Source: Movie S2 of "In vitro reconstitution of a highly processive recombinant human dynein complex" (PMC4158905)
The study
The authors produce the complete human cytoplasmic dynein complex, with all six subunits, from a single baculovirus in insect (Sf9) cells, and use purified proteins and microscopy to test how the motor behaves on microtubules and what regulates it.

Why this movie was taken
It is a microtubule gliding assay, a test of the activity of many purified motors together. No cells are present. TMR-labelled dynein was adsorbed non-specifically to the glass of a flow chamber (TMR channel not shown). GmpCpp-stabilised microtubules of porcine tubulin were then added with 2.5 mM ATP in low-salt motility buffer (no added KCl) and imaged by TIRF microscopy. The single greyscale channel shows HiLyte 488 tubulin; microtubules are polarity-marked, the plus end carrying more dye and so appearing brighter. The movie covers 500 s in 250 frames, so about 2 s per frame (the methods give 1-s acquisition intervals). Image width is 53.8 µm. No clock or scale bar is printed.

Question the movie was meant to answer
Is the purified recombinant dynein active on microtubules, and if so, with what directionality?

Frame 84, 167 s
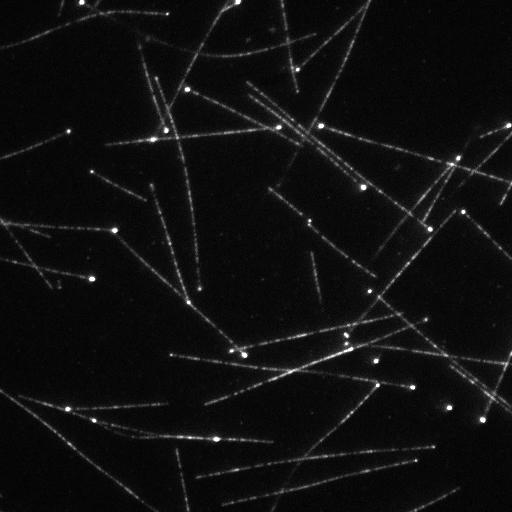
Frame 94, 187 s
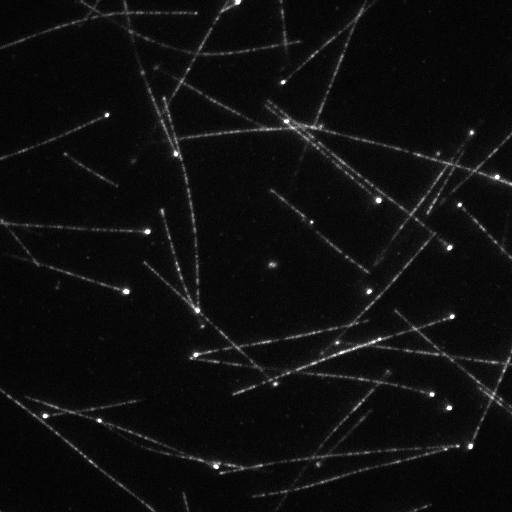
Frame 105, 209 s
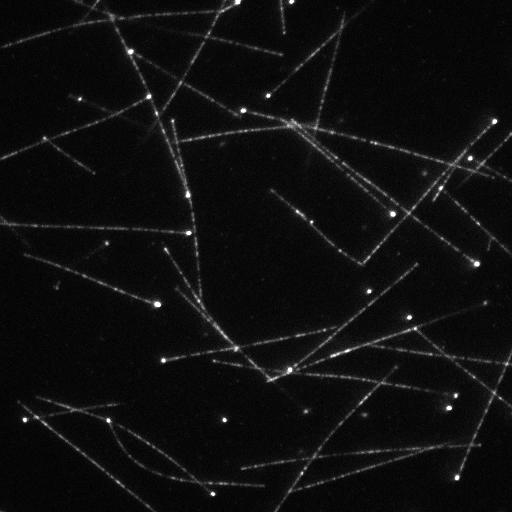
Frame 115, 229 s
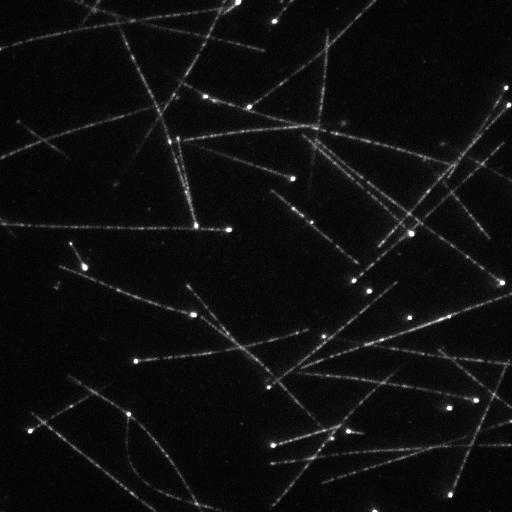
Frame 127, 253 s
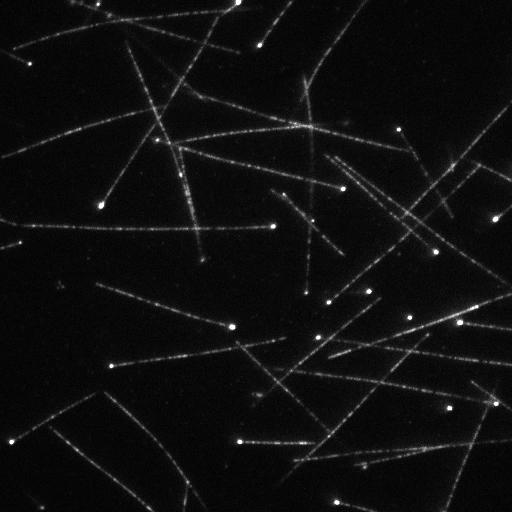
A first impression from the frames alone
A 225 s stall roughly matches the time an antiparallel microtubule lies alongside, followed by a run of about one filament length and a second stop. Seen: the short filament stops when the two caps meet near 166 s. Its cap then keeps the same position until about 386 s. The opposing filament creeps past it at only about 0.06 µm/s (about 2.3 µm between 213 and 253 s), well below the 0.2 µm/s of others. The opposing rear appears to clear the short filament by about 355 to 369 s, and the short one starts gliding at about 391 s. It moves about 5 µm by 450 s, then its cap and rear stay almost in place until 500 s, where it lies beside the rear of a horizontal filament. My notes blamed an unspecified local bond. Inference: the brake may lie between the two microtubules, for example dynein or sticky tubulin bridging the overlap, with force from both sides balanced. The lag of some 20 to 30 s between clearance and release, and the second stop, also fit a sticky glass site or a defective filament.

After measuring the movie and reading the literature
A microtubule stalls twice near one spot
One short microtubule stopped for about 225 seconds when it met an oncoming one, then slid about its own length and stopped again with its tail close to where its tip had been stuck, which hints at a spot on the glass holding it but does not prove it.

Tests that are missing or went against me come first. The dynein channel is not supplied, so nothing can be said about which molecules sit where. I did not count across the movie how often tails stop where tips had stopped. And the oncoming filament passed over or beside the suspected spot without being held (0 of 1).

The stall itself is real. A 5.4 µm microtubule stops as its cap meets that of an oncoming microtubule at frames 83-84 and hardly moves until frames 195-197, some 225 s. It then slides about one filament length and stops until the end.

A brake between the two microtubules is not the best account, but is not excluded. For it, the stop starts at contact, and the oncoming filament's mean window speed falls from 0.078 to 0.041 µm/s. Against it, that filament speeds up to 0.13-0.16 µm/s while overlap covers the whole short filament, and release comes 30-50 s after overlap ends. One other short filament was still for 139 s, untouched in sampled frames for the first 90 s or so. Overlap is therefore not needed for a long stall, though that untouched stall is shorter than this one.

In this one filament, the second stop puts the tail about 0.14-0.34 µm from where the tip had been held, and the filament's line crosses that point during the run. A spot on the glass that catches first the tip and then the tail would explain why the run equals one filament length. Against a single spot, the whole filament is still and straight in the first stop and does not swivel, whereas pushing motors behind a pinned tip should bend it. Motion along the filament's own axis makes part of the coincidence expected. I give a contributing spot about 50%, and a dynein that holds, pulls and then keeps the tail 10-15%. Many static motors under a short filament is the main alternative. A third, bent filament that straightens across the tip may have triggered release; this was seen in two of two releases looked at, without a control count.

The source paper shows gliding in Fig 3A and a speed histogram in its review file and, in what I read, does not discuss stalls. The nearest published case is tip pinning of kinesin-driven microtubules; pausing of dynein-dynactin particles at minus ends and dynein bridging are also known. What remains new is one tail stop near one former tip position. Sparse motors, the dynein channel and a count of stop positions would decide it.

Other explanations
1. Brake between the antiparallel microtubules, about 20% as main cause. For: stop begins at cap contact; opposing speed falls from 0.078 to 0.041 µm/s on average, with a low of 0.007. Against: 0.13-0.16 µm/s at full overlap; release 30-50 s after clearance; another stall without overlap. Of 2 pairs looked at, this one slowed; at the upper-right pair two tracks ran at 0.18-0.21 µm/s, but I took that pair's antiparallel geometry from the images and did not measure its overlap. No population of pairs was counted.
2. Many static or weak motors under a short filament, or a defective filament, about 25%. For: slow from the start; whole filament still and straight; 6.3 µm filament also stalls; about 8% of ten-frame windows for 102 bright caps are below 0.02 µm/s, including some slow debris. Against: does not predict the matching stop positions.
3. Third filament as release trigger, about 35%, compatible with any of these. For: it straightens as the cap leaves; the other stalled filament also left while crossed. That is 2 of 2 releases looked at, with no control count of crossings that release nothing.
4. Tracking or focus artefact, under 3%.

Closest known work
Nearest: PMC9719553 (opened passages), kinesin gliding microtubules pinned at the leading tip, most probably by a defective motor or dust. Same: tip held at a surface spot. Differs: pinned filaments there bend and break; this one stayed straight. What would be left as new is only the tail stopping where the tip had been held, n = 1, with full-length human dynein.
PMC3985186 (opened passages): dynein-dynactin RNA particles pause at microtubule minus ends, about 10 s or about 1 min. Differs: particles with dynactin on fixed microtubules.
PMC3762337 (opened passages): dynein crosslinks and slides antiparallel microtubules; rat brain dynein 10 nm/s with frequent pausing against 615 nm/s surface gliding. Closest to the brake idea. Differs: motors between microtubules, not a motor-coated glass.
PMC4569553 (opened passages): cytoplasmic dynein gliding; passages found do not treat such stalls.
PMC4158905: source paper.

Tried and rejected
Overlap length as the sole control of speed: rejected by the opposing filament's speed-up at full overlap and the late release; a partial brake is not excluded. Overlap as a requirement for stalls: rejected by one filament that was untouched in the sampled frames to about frame 46 (about 90 s) and still until about frame 70 (139 s); its untouched stall is shorter than 225 s, so the strict test of an equally long isolated stall is not met. Horizontal filament as sustained cause of the second stop: its rear clears before the end and the short one stays, though it may have contributed at the start. Cap brightness as height signal: box mean 93-100 before, 67 in the stall, 48 after the opponent leaves, 66 on release, with saturated pixels and neighbours in the box; not used. First tracking run gave no output and was redone. No usable track for the second-stop cap; rear-edge profiles used instead. Of 26 tracks with stalls of at least 25 frames, many are debris or speckles of one filament; they were not all classified, so they give no stall rate.

